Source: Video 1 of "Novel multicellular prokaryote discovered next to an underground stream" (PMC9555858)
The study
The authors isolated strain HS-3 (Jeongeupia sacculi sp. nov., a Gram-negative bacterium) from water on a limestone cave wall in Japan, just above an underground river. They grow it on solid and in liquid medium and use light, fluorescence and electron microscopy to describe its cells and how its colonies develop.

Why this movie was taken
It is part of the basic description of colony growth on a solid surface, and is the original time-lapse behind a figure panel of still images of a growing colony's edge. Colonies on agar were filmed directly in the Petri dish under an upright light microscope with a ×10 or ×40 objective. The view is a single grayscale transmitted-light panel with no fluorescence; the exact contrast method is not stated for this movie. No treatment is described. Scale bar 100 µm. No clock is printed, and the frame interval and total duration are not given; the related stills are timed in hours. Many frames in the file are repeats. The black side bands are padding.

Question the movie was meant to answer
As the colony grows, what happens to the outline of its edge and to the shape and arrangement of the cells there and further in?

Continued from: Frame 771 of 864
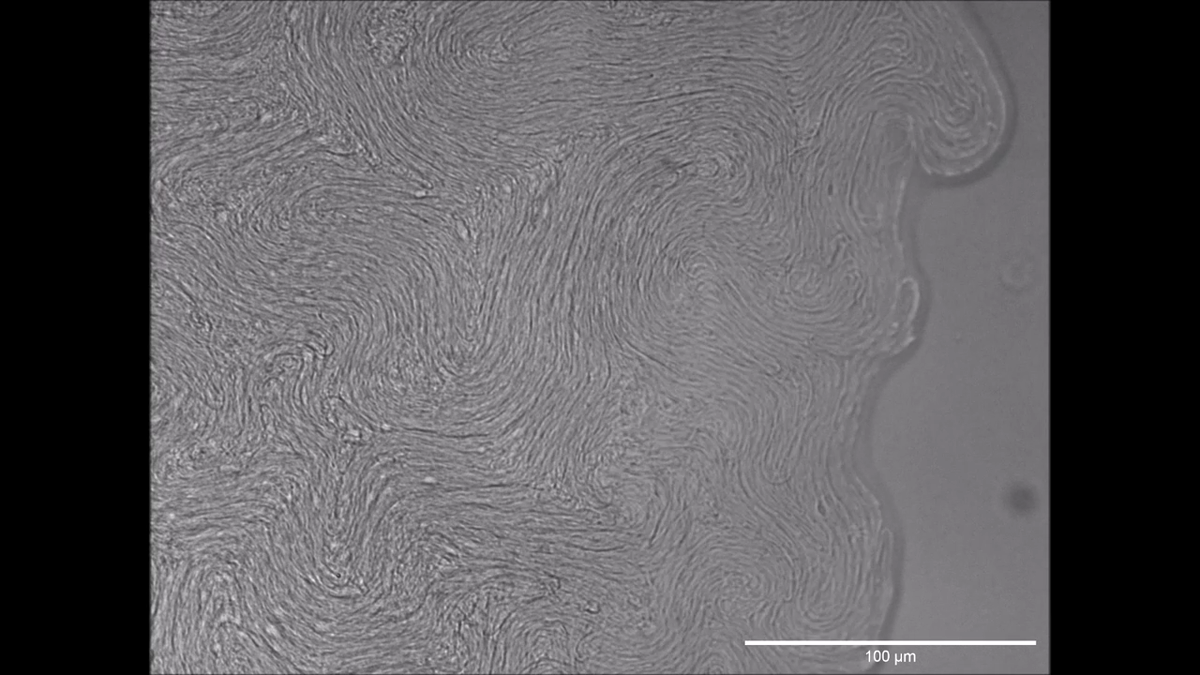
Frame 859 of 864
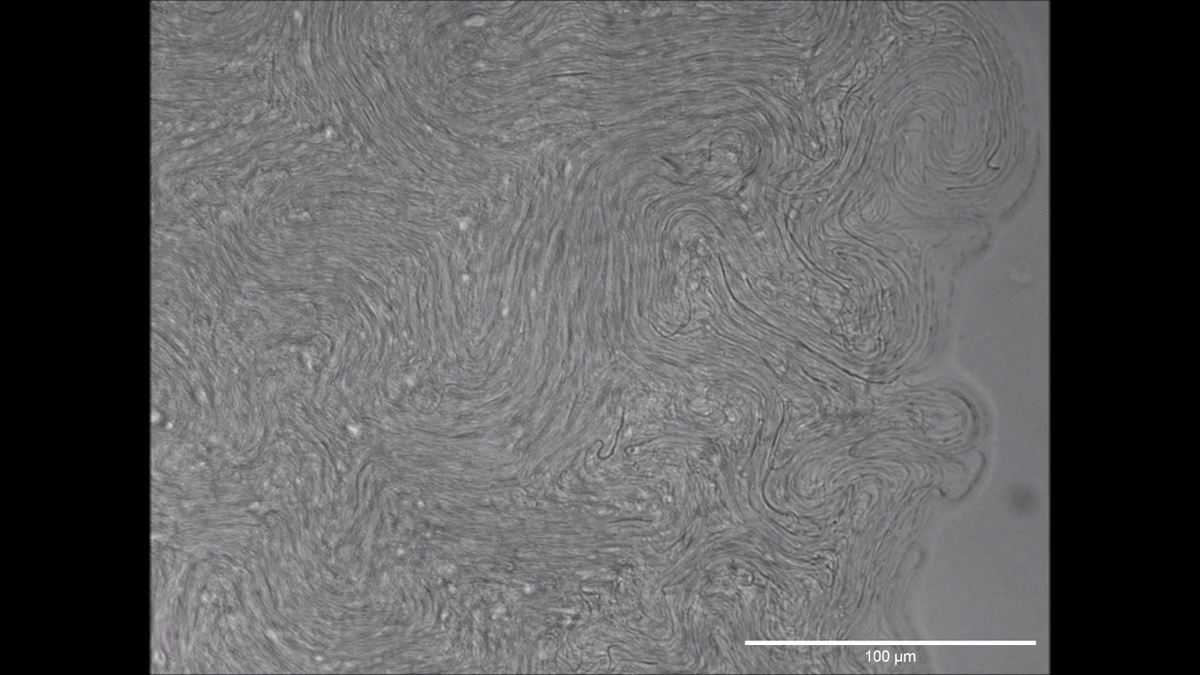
The colony turns its wavy, lagging edge into new lobes as buckled rows grow outward. Over probably about 2.5 h, the concave stretch below the margin loop gains roughly 40 µm, while the leading upper lobe gains only about 10 µm, so the flattened front's stall was partial and temporary. The waves there become paired, rounded lobes with a narrow dent between them, each enclosing a U-bend of rows; this supports confined elongation shaping the outline.

The marginal loop lengthens along the edge from about 25 to over 40 µm, then merges into the margin-parallel rows, so folded strands can be rebuilt into the rim. Above, the hook thickens and its hairpin winds into a spiral whorl as the corner beneath it shifts outward about 20 µm.

A late focus change makes strands look suddenly darker, but reveals some that run continuously for tens of micrometres and cross others. That favours filaments or chains and local overlap, though septa and height remain unresolved.

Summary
HS-3 cells elongate and divide on agar, and crowding turns their growth into outward pushing, side-by-side alignment and folding. Times are estimates: 144 distinct images at the captioned 10 min interval give about 24 h, although the caption says 30 h. The field was moved twice to follow the front, with no visible gap in growth.

At the start, short cell grain forms local swirls behind a gently lobed margin. By about 4 h (frame 157), interior rows point toward the front, and sharp bends in alignment lengthen behind the advancing lobes. By about 9 h (frame 325), sinuous rows, hairpins and whorls fill the interior and reach the outer band, and part of the front has stalled. From about 11 h (frame 389), lobes resume growth, merge and split while new folds form at concave corners. By about 24 h (frame 859), buckled rows shape paired lobes, and a spiral fills the leading lobe. The sheet stays cohesive throughout, but spreads ever more slowly: mean advance rises from about 5 to 8 µm or more per 10 min around 4–5 h, then falls to about 3.5 µm at 10–12 h and 1.5–2 µm after about 14 h. Confined elongation with uneven outward pushing is the likely driver of the folding, since older rows usually move less than the outer band.

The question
The movie answers the question partly. The outline clearly changes from shallow lobes (frame 1) to pronounced lobes and notches (157, 389), then to a buckled edge with hooks and paired bulges (771, 859); notches repeatedly fill as their flanks meet. Arrangement is also clear: margin-parallel rows persist along most of the edge, as in growing E. coli sheets (PMC6180060), while the interior passes from short swirling grain (1) through aligned rows (127, 157) to hairpins, whorls and tangles (325, 859).

Cell shape is less clear. Slender cells appear early and long strands late, but focus changes and unresolved septa leave open whether cells lengthened or joined in chains. The darkening central cell mass seen in the companion movies of mature colonies, captioned as coccobacillus cells, does not appear at this edge. Thickness is not measured.

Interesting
1. Closing notches and concave corners leave sharp bends in cell rows (frames 325, 389, 555). Edge geometry may therefore seed lasting misalignment. I am fairly confident of the association, less so of cause. Mapping orientation before and after closure, or moulding notches with agar barriers, would test it.

2. Where the front nearly stalled, its rows and margin became wavy together (771), then grew into paired lobes around U-bends (859). Buckling of strands held end to end could create new lobes; moderately sure. In chaining Bacillus subtilis, agar friction sets the length at which chains buckle and the radius at which edge circles split (PMC6533293). Tracking labelled strands while changing agar friction or blocking elongation would test whether HS-3 follows the same rule.

3. Some late strands run unbroken for tens of micrometres, one for roughly 75 µm, and cross others (859). Cells may filament or remain in chains, and layers may overlap. I am fairly sure of long strands, unsure of their make-up. Membrane and DNA stains would reveal septa; confocal stacks would reveal overlap.

4. Spreading slows about fivefold while folding intensifies. Biomass may go into folds and added layers, or nutrient loss may slow the cells; the movie cannot separate these. Single-cell lineages with height measurements would.

